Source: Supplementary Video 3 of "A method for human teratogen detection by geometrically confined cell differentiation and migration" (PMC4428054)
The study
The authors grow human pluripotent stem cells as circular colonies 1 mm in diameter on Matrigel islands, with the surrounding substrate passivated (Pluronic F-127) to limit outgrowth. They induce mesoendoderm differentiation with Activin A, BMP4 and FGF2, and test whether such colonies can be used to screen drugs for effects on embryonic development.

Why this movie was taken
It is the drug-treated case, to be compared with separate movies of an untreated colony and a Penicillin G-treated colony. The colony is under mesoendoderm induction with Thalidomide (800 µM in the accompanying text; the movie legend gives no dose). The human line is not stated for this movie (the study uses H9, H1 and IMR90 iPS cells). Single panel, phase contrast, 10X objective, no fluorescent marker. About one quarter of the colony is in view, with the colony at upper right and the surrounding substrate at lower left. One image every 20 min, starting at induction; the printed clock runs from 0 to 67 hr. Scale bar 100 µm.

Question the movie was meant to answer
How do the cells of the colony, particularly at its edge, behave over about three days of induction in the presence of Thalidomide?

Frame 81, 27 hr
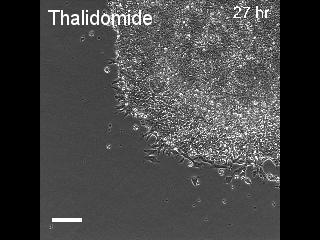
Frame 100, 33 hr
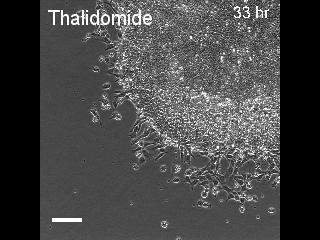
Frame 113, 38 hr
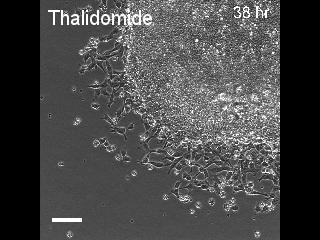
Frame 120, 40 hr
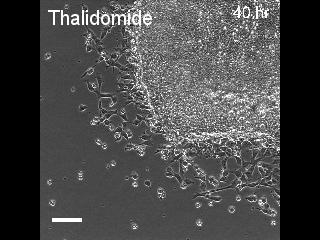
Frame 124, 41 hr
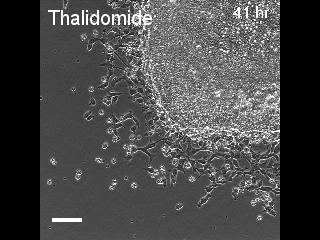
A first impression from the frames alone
The core withdraws strongly while dispersal continues, so Thalidomide may alter core tension or grip rather than breakout. Seen: while migrants occupy the surroundings, the left edge withdraws far inward until about 54 hr and the core becomes a rounded, sharply bounded mass. The earlier comparison gives about 170-220 µm withdrawal after 21 hr against about 10-100 µm in the two induced controls, with breakout beginning at similar times. Inference: the drug may weaken core-matrix adhesion, raise contractility, or reduce cell number by death, leaving the start of dispersal intact. At 800 µM, general toxicity or solvent effects are possible. One quarter of one colony cannot establish the effect.

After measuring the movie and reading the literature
Thalidomide colony pulls inward earlier and farther
In the one filmed stem-cell colony given Thalidomide, the dense centre pulled inward farther and somewhat earlier than in two comparison colonies, which pulled inward too, and the source paper already reports the stronger inward movement.

There is one Thalidomide movie, with no solvent-matched live control and no force, adhesion or death measurement. Cause and mechanism are therefore untested.

When these colonies are induced to mesoendoderm, rim cells break out after about a day, and then the dense tissue draws inward into a ridge. Does Thalidomide add a separate withdrawal of the core?

The withdrawal is real in this colony. The core edge retreats on 6 of 6 rays, 146-228 µm from 21 h, reaching about 181 µm at 53 h, while scattered cells still reach roughly 420-530 µm. Frames do not repeat or jump.

It is not special to the drug. Penicillin G withdraws on 6 of 6 rays (119-143 µm), above the first reader's control range; untreated on 4 of 6 (37-81 µm), with two rays at 0 and -16. From each colony's own peak, the means are 194, 192 and 133 µm: on that baseline Thalidomide equals Penicillin G, though control peaks partly follow the outgrown sheet. Per-ray speeds overlap, and half-withdrawal comes at 42 h against 45 and 49 h. The uninduced colony does not do this after 21 h. So the Thalidomide colony goes farther through a normal step, ending smaller.

Tissue inside the core moves inward as a body, 11-14 µm/h at 40-44 h, against 7-9.5 µm/h later in Penicillin G; a 10 µm/h test shift was recovered. This argues against rim loss as the whole cause. Phase contrast cannot separate contraction from an upper layer moving over a lower one.

Breakout starts at a similar time, but this colony already shrinks more in the first 12 h (117 µm against 46-77 µm; covered area agrees). The uninduced colony also shrinks on 6 of 6 rays, so early shrinkage alone needs no drug.

Toxicity is made unlikely by the survival curve and by the ring shift at 30 µM. Solvent is unmatched: DMSO against water. Penicillin G is an imperfect control: survival is roughly 76% at the filmed dose, and its highest dose also shifts the ring inward.

The paper already says Thalidomide cells move much more to the centre, plots it in Fig. 2d with migrants outside, and measures the centreward ring at 3 of 3 doses. Thalidomide changes integrin levels and migration in trophoblast cells; my searches found no test of colony tension. What is left is mechanism and an early shrinkage seen in one colony.

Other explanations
1. Changed tension or grip (the reader's inference). No force, adhesion, actomyosin or inhibitor data, so untested. Compatible with bulk inward flow and the extra early shrinkage. About 30% as a contributor, not exclusive of the best explanation; weaker grip and stronger pull cannot be told apart.

2. Cell loss or toxicity explains the shrinkage. Against: Fig. S6b shows about 115-118% H9 survival at the highest doses; bulk inward flow; same ring shift at 30 µM. For: many round bright cells outside the core, not scored live or dead; I did not find that the survival assay used patterned, induced colonies. About 10% as main cause.

3. Solvent. Thalidomide in DMSO (<0.25%), Penicillin G in water; vehicle of the untreated movie not found. About 10%.

4. Colony variation or field position. Untreated and Penicillin G differ by 95 µm in withdrawal from 21 h, more than the 55 µm between Penicillin G and Thalidomide. The movies alone cannot exclude it; fixed-colony boxplots make it unlikely for the final ring. About 20% for the size and timing differences measured here.

5. Impure comparison. Penicillin G at 200 µg/ml already gives H9 survival of roughly 76% (read from Fig. S6a), so its large withdrawal may partly be a drug effect, which would make the untreated movie (31 µm from 21 h) the better control and favour the first reader. About 15%.

6. Drift, edits, display scaling. No duplicates or jumps; all six rays retreat. Under 3%.

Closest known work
Nearest: PMC4428054 (source, opened). Same movie and effect, plotted and quantified in fixed colonies; it calls this migration and does not test tension or adhesion. Left as new: only the bulk-flow estimate and the larger pre-breakout shrinkage, each in 1 colony.
PMC5561212 (opened by passages, same group): extends the patterned assay to many compounds; Thalidomide appears only as history there.
PMC7046148 (opened by passages): thalidomide blocks hiPSC lateral plate mesoderm differentiation through CRBN and SALL4, IC50 below 1 µM, no dose-dependent change in cell number; no colony geometry.
PMC1592099 (opened, abstract and introduction): thalidomide alters trophoblast migration and beta1 and alpha5 integrin levels; other cell type and wound assay.
PMC10064534 (opened by passages): actomyosin concentrated at the edge of hiPSC colonies during collective migration; no thalidomide.
PMC3429450 (opened by keyword): thalidomide signatures in hESC; only beta-actin as reference matched.
PMC13108843 (not opened): actomyosin contractility suppresses hPSC mesoderm induction.

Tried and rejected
Circle fits of first frames gave unequal radii and centres (444-550 µm, residuals 13-41 µm), so one fixed centre was used; sensitivity to that centre was not tested. The edge trace is locally wrong at early times on some rays (for example Thalidomide ray 46 starts at 373 µm) and follows the outgrown sheet on some control rays at 30-42 h. A first velocity estimate was noisy near the edge and gave some outward values (-9.3 µm/h at r 260, 54 h, Thalidomide); it was replaced by one with quartiles and a known added shift. There, values at r 400, and outside the core after 44-48 h with Thalidomide, are unreliable (quartiles -25 to +34). Migrant-zone texture saturated near 1 in 3 of 3 induced movies, so it did not show the sparser Thalidomide migrants visible by eye. Dead or floating cells were not counted. The control range of 10-100 µm was rejected because Penicillin G exceeds it on 6 of 6 rays from 21 h.

